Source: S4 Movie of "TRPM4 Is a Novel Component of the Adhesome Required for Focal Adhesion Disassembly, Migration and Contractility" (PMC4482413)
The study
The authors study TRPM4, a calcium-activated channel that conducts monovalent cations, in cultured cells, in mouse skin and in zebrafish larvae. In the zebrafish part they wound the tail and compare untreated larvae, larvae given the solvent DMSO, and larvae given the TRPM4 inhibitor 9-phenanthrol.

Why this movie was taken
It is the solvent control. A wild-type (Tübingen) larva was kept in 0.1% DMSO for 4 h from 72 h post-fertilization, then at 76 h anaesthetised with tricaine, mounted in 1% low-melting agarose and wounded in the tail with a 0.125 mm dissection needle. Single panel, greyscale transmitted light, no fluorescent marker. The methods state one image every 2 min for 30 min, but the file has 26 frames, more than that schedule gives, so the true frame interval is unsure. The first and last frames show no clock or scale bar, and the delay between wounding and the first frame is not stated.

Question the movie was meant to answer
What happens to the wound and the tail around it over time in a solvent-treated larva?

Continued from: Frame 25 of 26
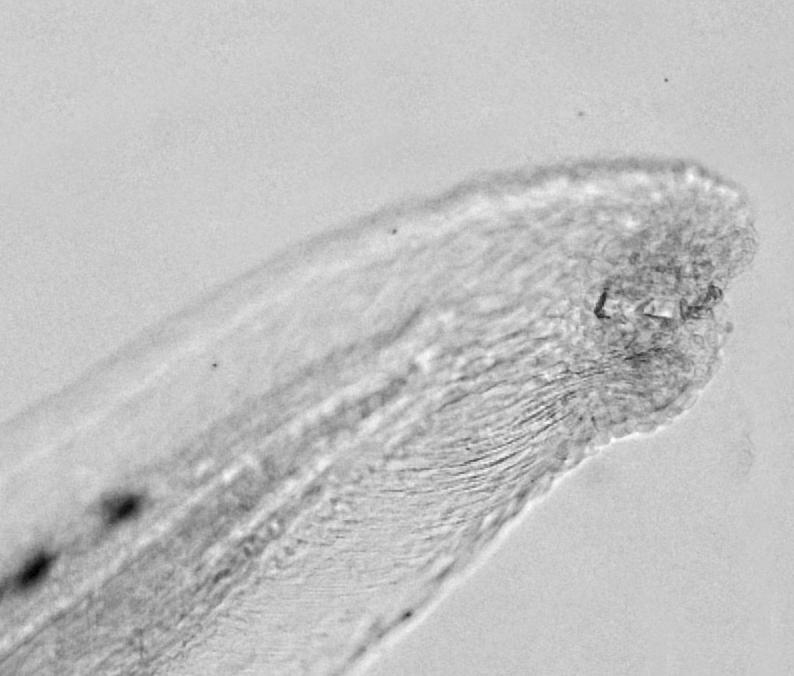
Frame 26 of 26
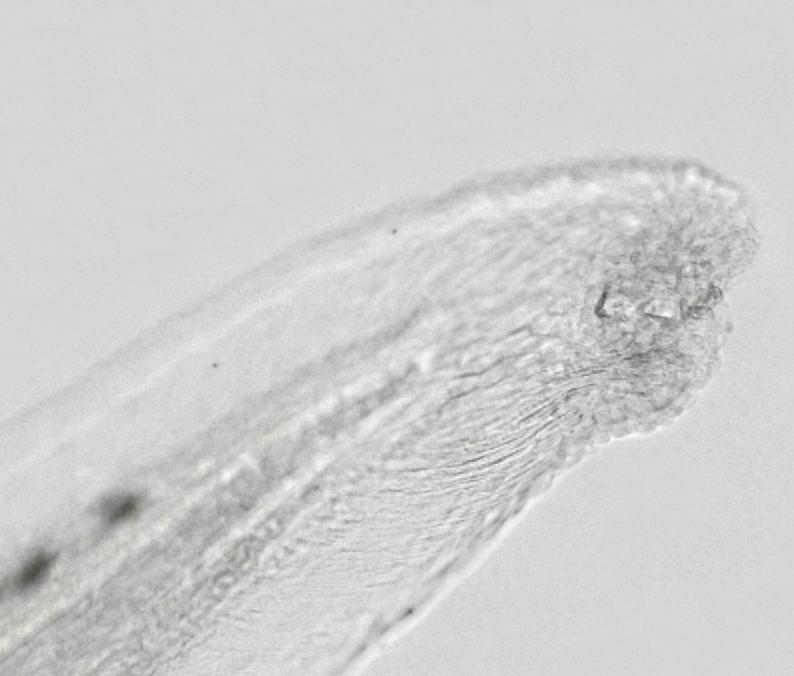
The wound ends the movie contracted and still under tension, with no visible new step of closure. The apex, the pale patch and the plug of probably damaged cells keep their arrangement, and the marginal notch remains, so a complete epidermal seal is still unproven. The skin has not stopped: the dark speck takes one more inward step of the usual size, and the skin of the melanophore-side lobe slides slightly wound-ward, while the melanophores slip a trace headward. The paler melanophores reflect higher brightness, not pigment movement.

Over the whole movie, this solvent-treated larva draws its wound lips together quickly while the surrounding fold collapses steadily toward the wound, losing over a third of its width level with the notochord tip, mostly by frame 17; slower skin creep then continues to the end. Contraction around the wound together with sustained basal keratinocyte crawling would explain this, but contraction alone remains possible. Whether TRPM4 contributes can be judged only against the untreated and 9-phenanthrol-treated larvae.

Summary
The larval fin fold is two thin epidermal sheets over sparse mesenchyme, stiffened by actinotrichia. In fin tears of 3-day larvae, the superficial layer contracts around the wound while basal cells crawl toward it, stopping within about 15–20 min [PMC7721437]. Crawling requires focal adhesion turnover. None of this is labelled here.

Times are nominal, at the stated 2 min per frame; if 26 frames span 30 min, they shrink to about 60%, and the delay after wounding is unknown. The cleft gapes at frame 1 (0 min). The lips approach by frame 2 and nearly meet by frames 5–6 (8–10 min), leaving a hole that narrows to a slit by frame 9 (16 min), plugged by rounded, probably damaged cells. From the start, both outer margins draw in. Level with the notochord tip the fold loses about 38% of its width, nine-tenths of that by frame 17 (32 min). The slit blurs from frame 15 (28 min) as focus shifts, but a pale streak or patch stays on its line to the end (50 min). Skin still creeps wound-ward at about half its earlier pace, while the tail axis slips slightly headward.

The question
The movie answers this largely. In this solvent-treated larva the lips come together quickly (frames 1–6) while the surrounding fold is steadily pulled in and crumpled around the wound (frames 1–17). By frames 21–26 the tail end is narrower, with a bent margin and a compact knot of tissue, and change has slowed without stopping.

Complete sealing is not shown: the pale patch and marginal notch remain at frame 26. The companion movies give some context. The untreated larva's fold also collapses around its wound, losing roughly half its width there, so DMSO does not abolish the response. The 9-phenanthrol larva's fold narrows only by roughly a tenth. With one larva per movie and different cuts, this agrees with the inhibitor slowing tissue movement, but does not prove that TRPM4 is needed.

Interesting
1. Distant skin moves faster than the wound rim: a rounded body far from the cleft, and the skin around it, slide wound-ward at a steady pace (frames 6–14) while the slit barely changes after frame 9. Distant keratinocytes may be crawling rather than being reeled in. I am confident of the movement, less of the cause; a lone migrating leukocyte is unlikely because skin and margin move too. Tracking mosaically labelled basal keratinocytes, with Arp2/3 or myosin II inhibited, would test this.

2. Striations beside the wound change from a fan (frame 1) into tight curved bundles (frames 21–26). Actinotrichia may be bent and gathered by epidermal traction, or some lines may be skin wrinkles along the pull. The reorientation is clear, but refocusing exaggerates its sharpness. Second-harmonic imaging of collagen, plus laser cuts to measure recoil, would test tension.

3. A sharp-edged pale patch, nearly as pale as the water outside, stays where the slit lay, beside rounded bodies at the mouth. Uncleared dying cells may obstruct sealing, or the bodies may be curled living flaps and the patch a thin window. My confidence is low. A death dye, a membrane marker with confocal sections and a dye-penetration assay would separate these.

